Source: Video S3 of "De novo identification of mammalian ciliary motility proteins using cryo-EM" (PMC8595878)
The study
The authors use cryo-EM to build an atomic model of doublet microtubules from bovine airway cilia, then remove two of the proteins found in it, Pierce1 and Pierce2, from zebrafish and mice and examine the cilia and the animals.

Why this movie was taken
To look at cilia in live zebrafish embryos lacking both genes (maternal-zygotic p1-/-; p2-/-). High-speed transmitted-light video, greyscale, no fluorescent marker, 63X water-dipping objective. Six labelled panels. Top row, Kupffer's vesicle (KV, the fish left-right organizer) at 14 hours post fertilization (hpf), embedded in agarose: A, wild type; B, double mutant; C, double mutant injected at the one-cell stage with pierce1 mRNA; D, the same with pierce2 mRNA. Bottom row, double mutant only: E, pronephric duct cilia at 24 hpf; F, olfactory pit cilia at 72 hpf. No wild-type panel is shown for E or F. Frame rate, playback speed and scale are not given.

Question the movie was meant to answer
What is the ciliary motility in each panel, and does it differ between genotypes, mRNA injections and tissues?

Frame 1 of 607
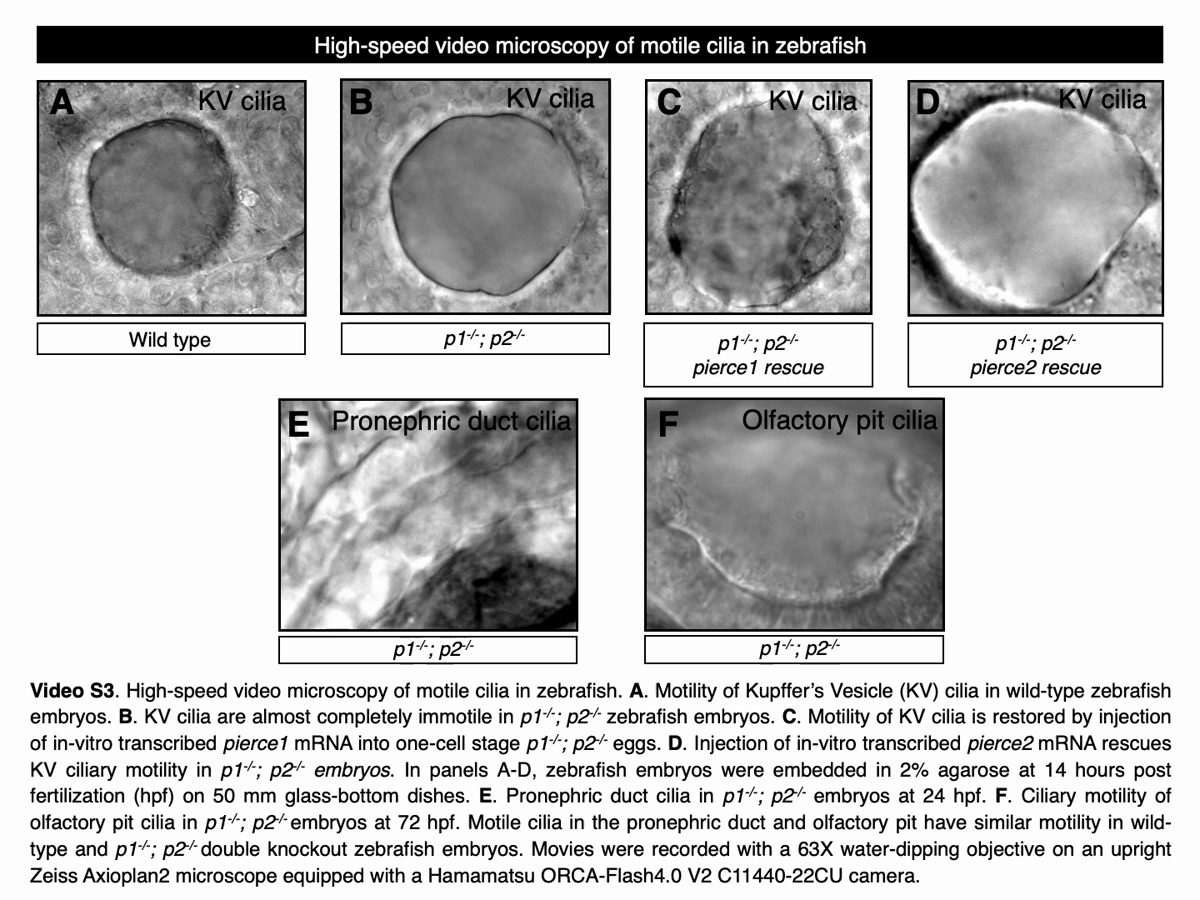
Kupffer's vesicle is a closed, fluid-filled epithelial sac whose lining cells each carry one cilium. In wild-type fish these cilia rotate and drive a leftward-biased flow that sets left-right asymmetry. Each axoneme bends when dynein arms on its doublet microtubules slide neighbouring doublets. Pierce1 and Pierce2 sit inside the doublet, and the authors' model probably places them where outer dynein arms dock, so their loss could weaken the motors' attachment from within. The experiment asks whether mutant cilia still beat, whether either mRNA alone restores beating, and whether pronephric duct and olfactory pit cilia, which move fluid along the tubule and over the nasal epithelium, need these proteins equally.

At the start, all four vesicles have inflated, including the uninjected mutant, so lumen opening does not visibly require Pierce1 or Pierce2. This fits other work in which inflation depends on CFTR-driven fluid secretion [PMC4728361]. The wild-type, mutant and *pierce2*-injected vesicles are cut through an open lumen; the *pierce1*-injected one looks mottled, probably because focus grazes its lining, where cilia would be seen end-on. Vesicle sizes cannot be compared without a scale. The mutant olfactory pit has a fringed apical border, probably cilia, and the mutant duct runs between oblique walls. A single frame cannot show beating; the printed caption gives the authors' conclusion, which later frames must test.

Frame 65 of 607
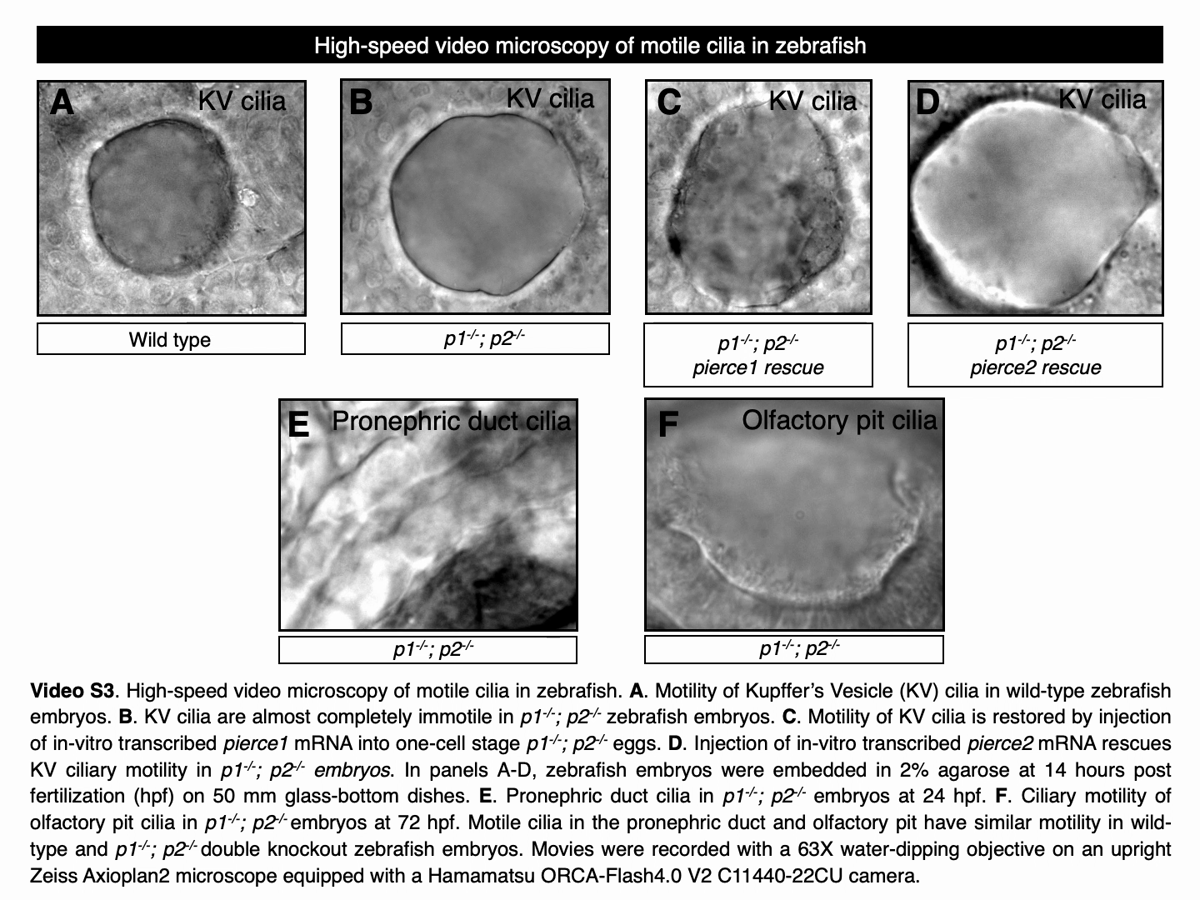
Wild-type Kupffer's vesicle cilia are rotating: around the lumen wall about a dozen fine dark lines sweep small fans and come back to the same posture about every 14–16 frames. Cilia in both mRNA-injected vesicles move as fast. With *pierce1* they are seen mostly end-on, as dots circling at many places on the lining; with *pierce2* they are seen from the side and from above, as bending lines and circling tips. Either protein supplied alone therefore seems enough to let dyneins drive rotation.

The uninjected mutant differs sharply. Its lumen wall carries a few fine stubs, but none cycles at that pace. One cilium tip swings once from the wall toward the lumen at about frames 25–40, then hardly moves, and a straight cilium beside it holds still. Some motor activity may remain, but not a regular beat.

In the mutant olfactory pit, cilia on one side wall and along the floor change posture from frame to frame over a fixed epithelium. In the mutant pronephric duct, fine lines flicker rhythmically within a narrow band, the lumen, between the oblique walls. So cilia in both tissues beat without either Pierce protein.

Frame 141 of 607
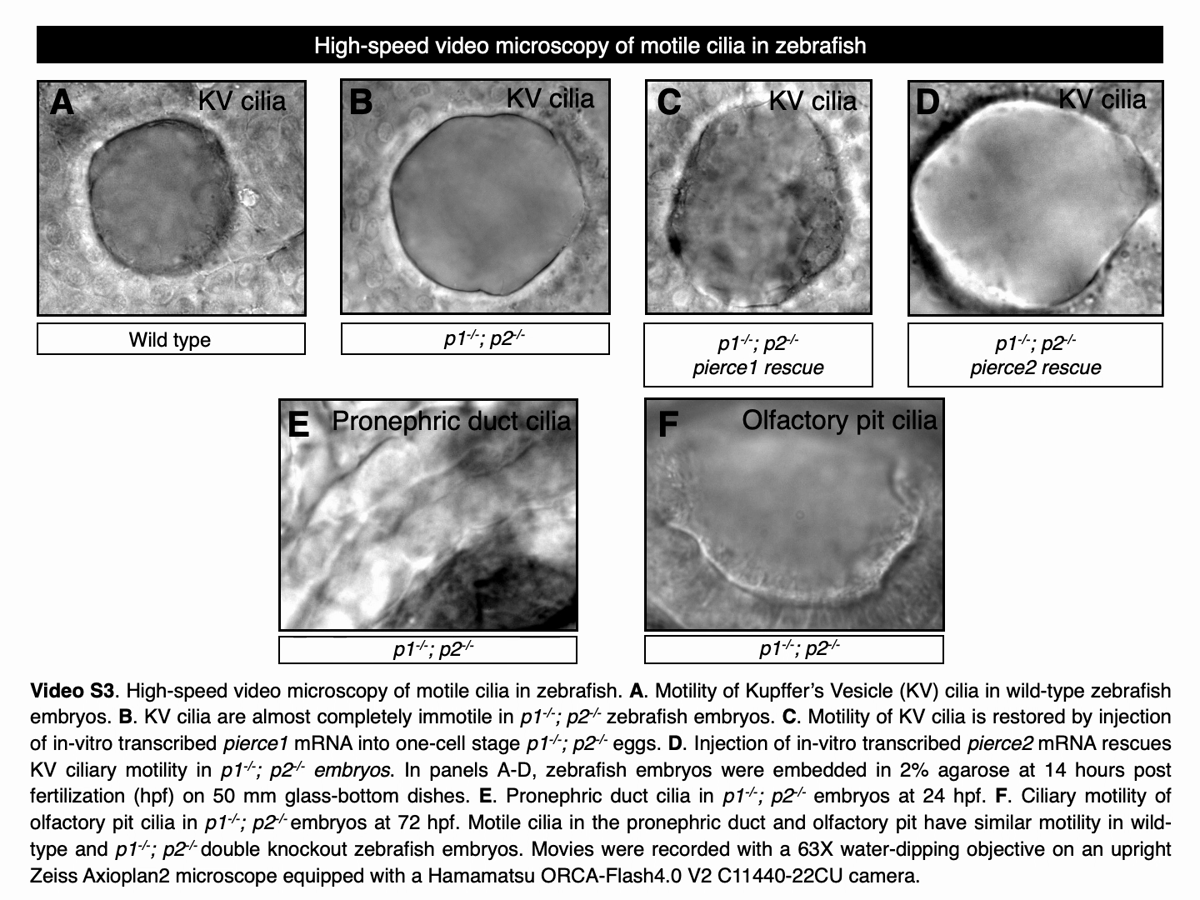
The mutant vesicle's cilia remain nearly paralysed while wild-type and rescued ones keep turning. The mutant cilium that had swung out creeps back toward the wall over some 75 frames, and its straight neighbour stays put. In the same span each tracked wild-type cilium completes about five turns. In the *pierce2*-injected vesicle single cilia can be followed through whole cycles: one near the wall takes an S-shaped bend, flattens, and bends again about 14 frames later, and another traces a closed circle, always in the same direction. In the *pierce1*-injected vesicle the end-on tips circle every 9–14 frames or so.

This circling is what a flow-generating organizer needs, and the wild-type fluid does seem to move: a small dark particle comes into focus inside the lumen and drifts steadily along the wall.

The mutant olfactory cilia keep swinging. On the floor, long fine processes stand up and lean over again within about 18 frames. Other work places the motile multiciliated cells mainly at the pit's rim and immotile cilia toward its centre [PMC8393663; PMC9940908], so this section may cut through ciliated rim. Duct cilia also continue.

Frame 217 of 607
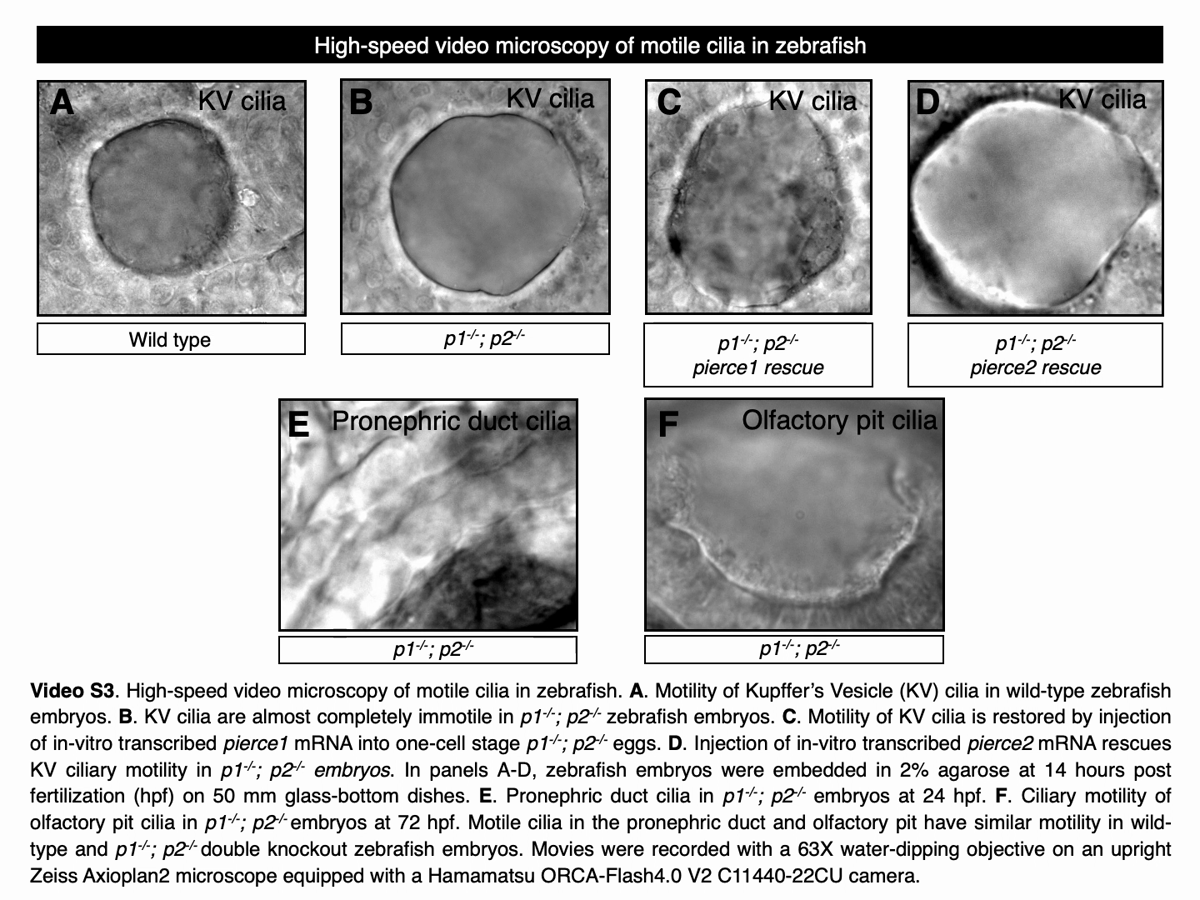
In the mutant olfactory pit, multiciliated cells keep beating over one side wall, the floor and the lower part of the opposite wall. Their fine processes rearrange continuously while the epithelium holds its outline. The smooth curved flap at the opposite lip does not take part: it moves only as much as the tissue below, so it is probably an epithelial fold rather than cilia.

The mutant pronephric duct's cilia also beat, as a rhythmic flicker confined to the lumen and repeating roughly every six or seven frames. Multiciliated and single cilia crowd this narrow tube in other zebrafish work, which probably explains why individual strokes overlap.

In the organizer, wild-type and both kinds of rescued cilia keep rotating. The wild-type particle continues along its curved path, and in the *pierce2*-injected vesicle a bright particle also drifts in from the wall. Both are probably carried by cilia-driven flow, so rescue with *pierce2* seems to restore fluid movement as well as bending. The uninjected mutant's swinging cilium finishes its slow return to the wall. Its few cilia stand or creep, and no particle is there to report flow.

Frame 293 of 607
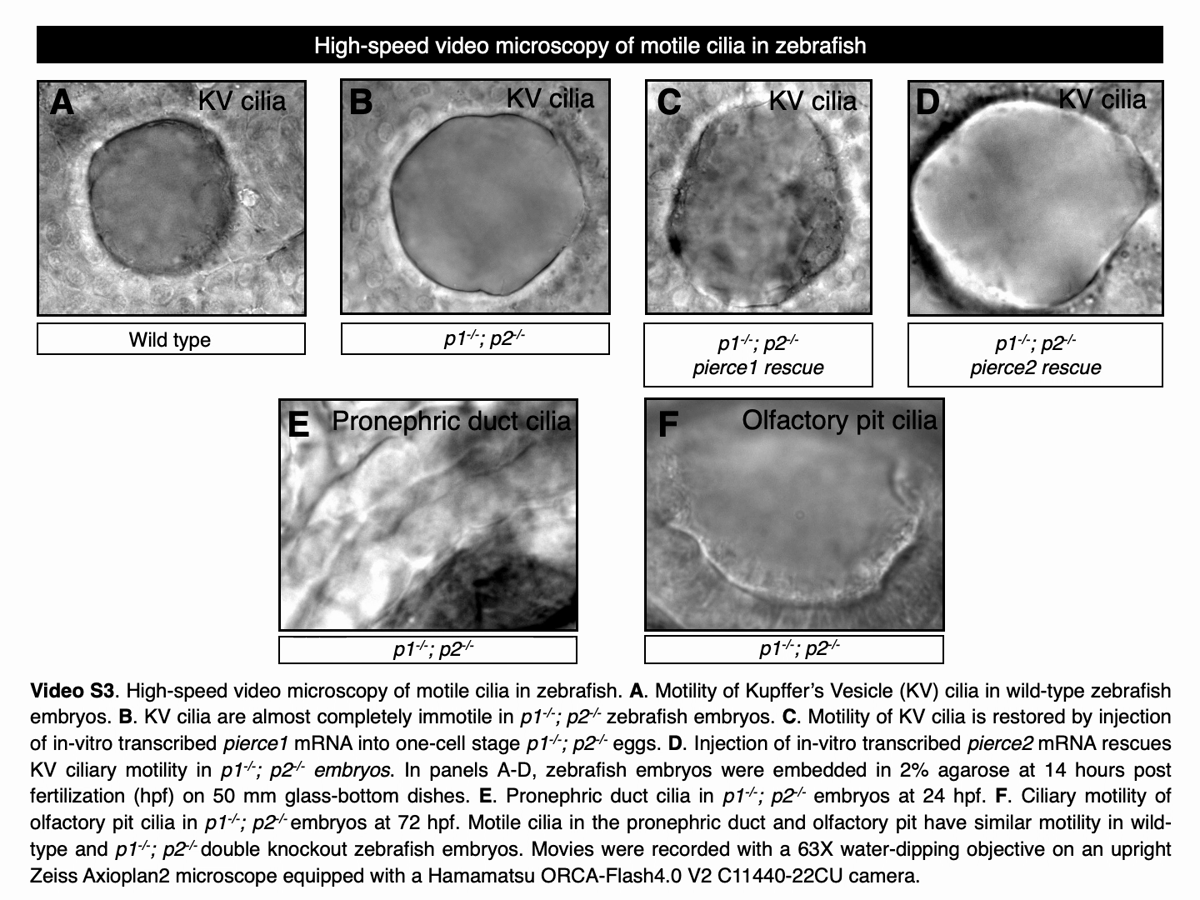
The mutant vesicle's cilium starts a second slow loop: at about frames 225–242 its tip sweeps out from the wall again, roughly 200 frames after the first sweep, then drifts back. Wild-type cilia turn about a dozen times between those two sweeps. This clip repeats images, so the ratio is only approximate, but the mutant cilium is several-fold slower and irregular, while its straight neighbour stays still. Weakly or sparsely attached dyneins could produce such sluggish loops; other work finds slow, irregular and immotile vesicle cilia after loss of the docking protein Armc4 [PMC10139691].

Wild-type and both rescued vesicles keep their steady rotation. The particles in the wild-type and *pierce2*-injected lumens go on drifting along the wall and inward.

The olfactory and duct cilia of the same mutant genotype keep beating quickly. Enough dynein must be working on their doublets without either Pierce protein, so the defect depends on the type of cilium. Whether they beat at the normal rate cannot be judged without wild-type panels.

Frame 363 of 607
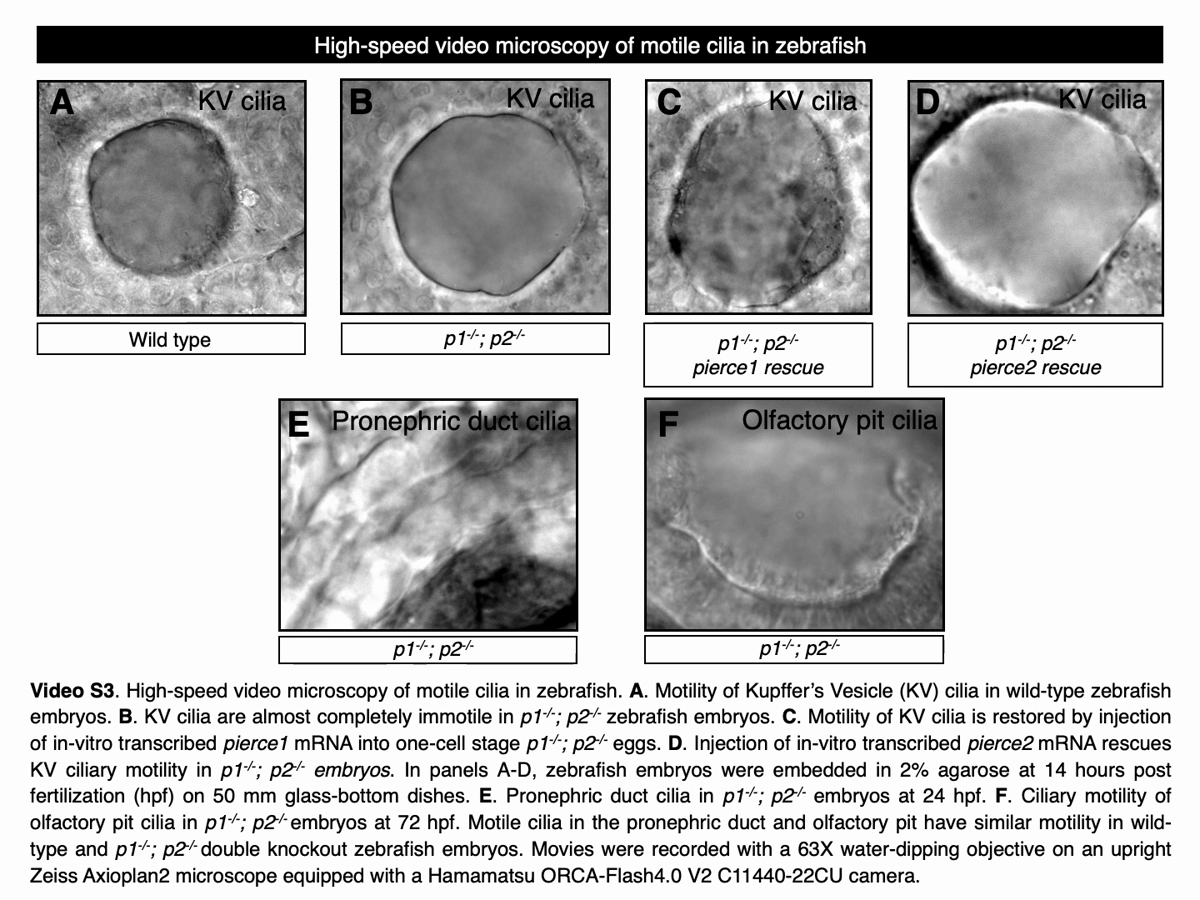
Beating continues unchanged in every tissue except the mutant organizer. Mutant olfactory cilia swing over the side wall and floor, and mutant duct cilia flicker in the lumen with the same quick rhythm as before.

Leftover maternal protein is an unlikely explanation for this movement, because these are maternal-zygotic mutants and their eggs should have lacked functional transcripts of both genes. More likely, other doublet or docking proteins hold enough dynein in these cilia. That is a guess, since the movie shows no molecules.

In the wild-type vesicle cilia keep rotating, and the drifting particle turns from the wall toward the lumen and slows. The *pierce1*- and *pierce2*-injected cilia keep circling. The uninjected mutant's moving cilium creeps back along the wall, completing its loop. Its straight neighbour foreshortens near frame 340, ending as a dark dot where its tip comes into focus, so it probably tilted slightly and then stopped. Wild-type vesicles also contain some immotile cilia in other work, about one in five [PMC8393663], but here no visible mutant cilium rotates at a normal pace.

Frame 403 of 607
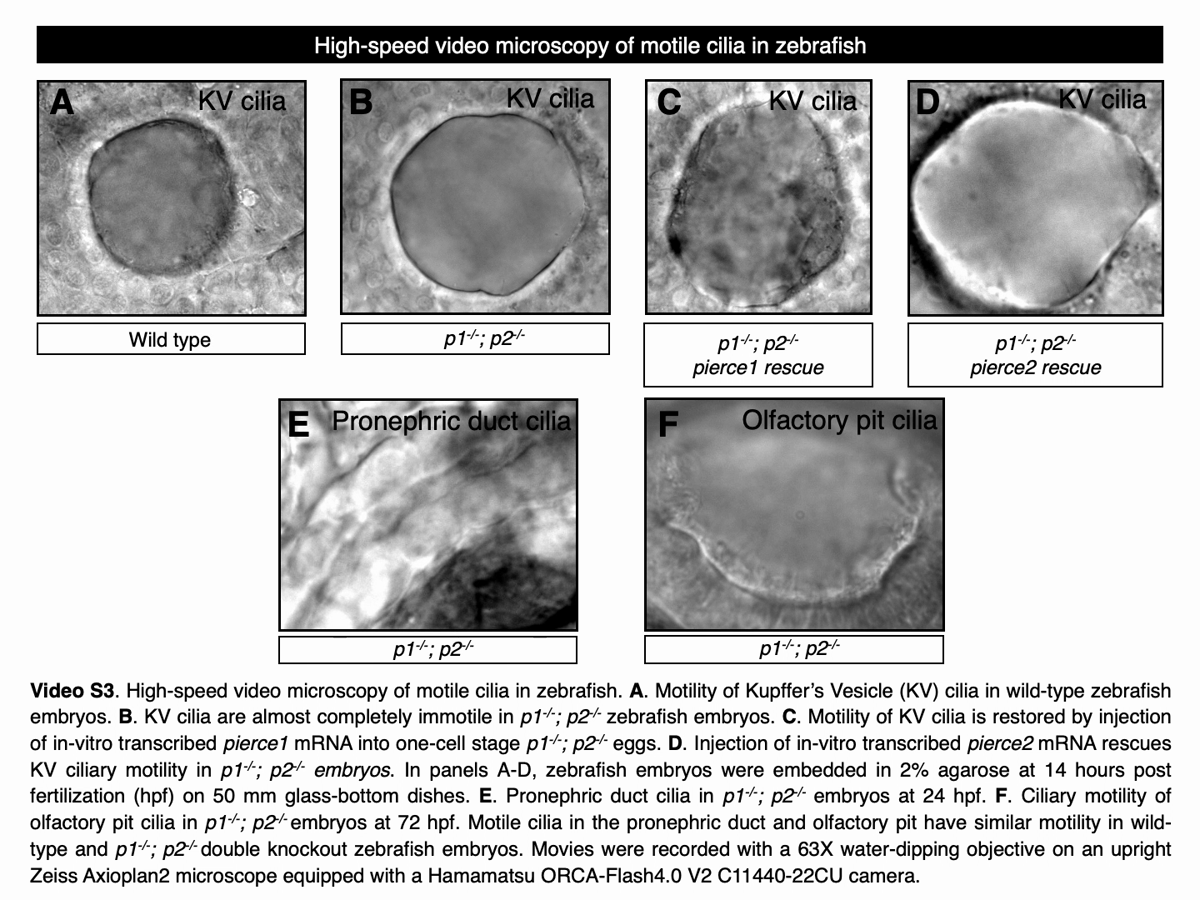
The mutant organizer shows one more sluggish sweep: at about frames 363–380 the same cilium tip leaves the wall and heads into the lumen, some 135 frames after its previous sweep. The intervals between sweeps are unequal, so this is an irregular movement rather than a slow but steady beat. Its neighbour, seen as a dot, stays still.

The *pierce2*-injected vesicle, by contrast, has plainly recovered: cilia on its wall bend and circle every 14 frames or so, and the drifting particle near the top of the lumen is still moving as it fades from focus. A second, dark spot stays in place and so reports no flow; it may not be free in the fluid. The *pierce1*-injected cilia keep circling at a similar or faster pace, and wild-type cilia at theirs.

Mutant olfactory cilia keep swinging over the side wall and floor, and mutant duct cilia keep flickering in the lumen. Within one genotype, then, motility is lost in the organizer and kept in two other ciliated tissues.

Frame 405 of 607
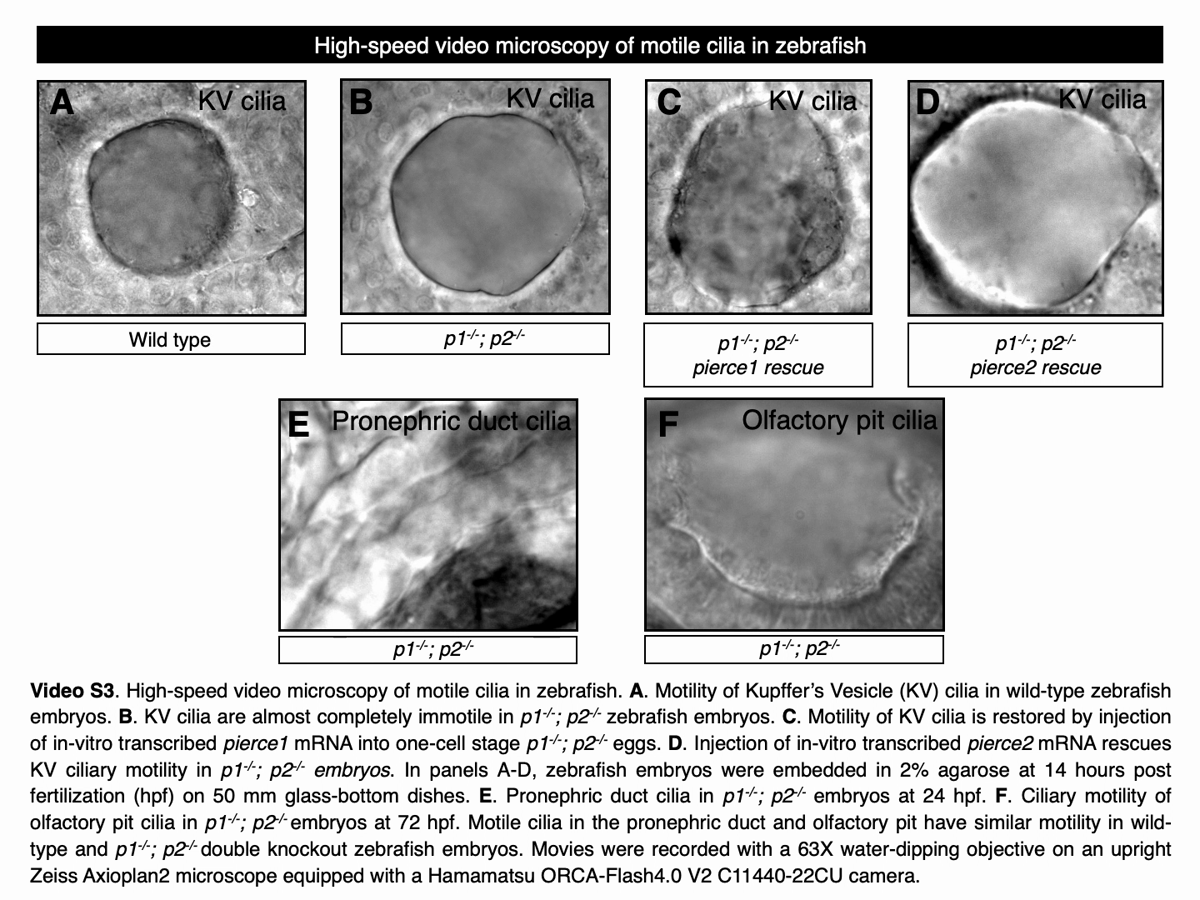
Nothing biological can be read from the change here. Both mRNA-injected vesicles, the mutant duct and the mutant olfactory pit all jump back together to their appearance at frame 1, because these four clips start again. The apparent reshaping in the olfactory pit is this restart and not a stroke, and the slight step in the *pierce2*-injected vesicle's wall has the same cause. Later movement in these four panels repeats what was already shown and adds no independent evidence.

The wild-type and uninjected mutant vesicles run on without a break. Wild-type cilia advance a small part of a turn, and the mutant's creeping cilium and its still neighbour do not visibly move. The small ring out in the olfactory pit does not share the faint tremor of the tissue around it, so it is probably not in the fish and says nothing about flow.

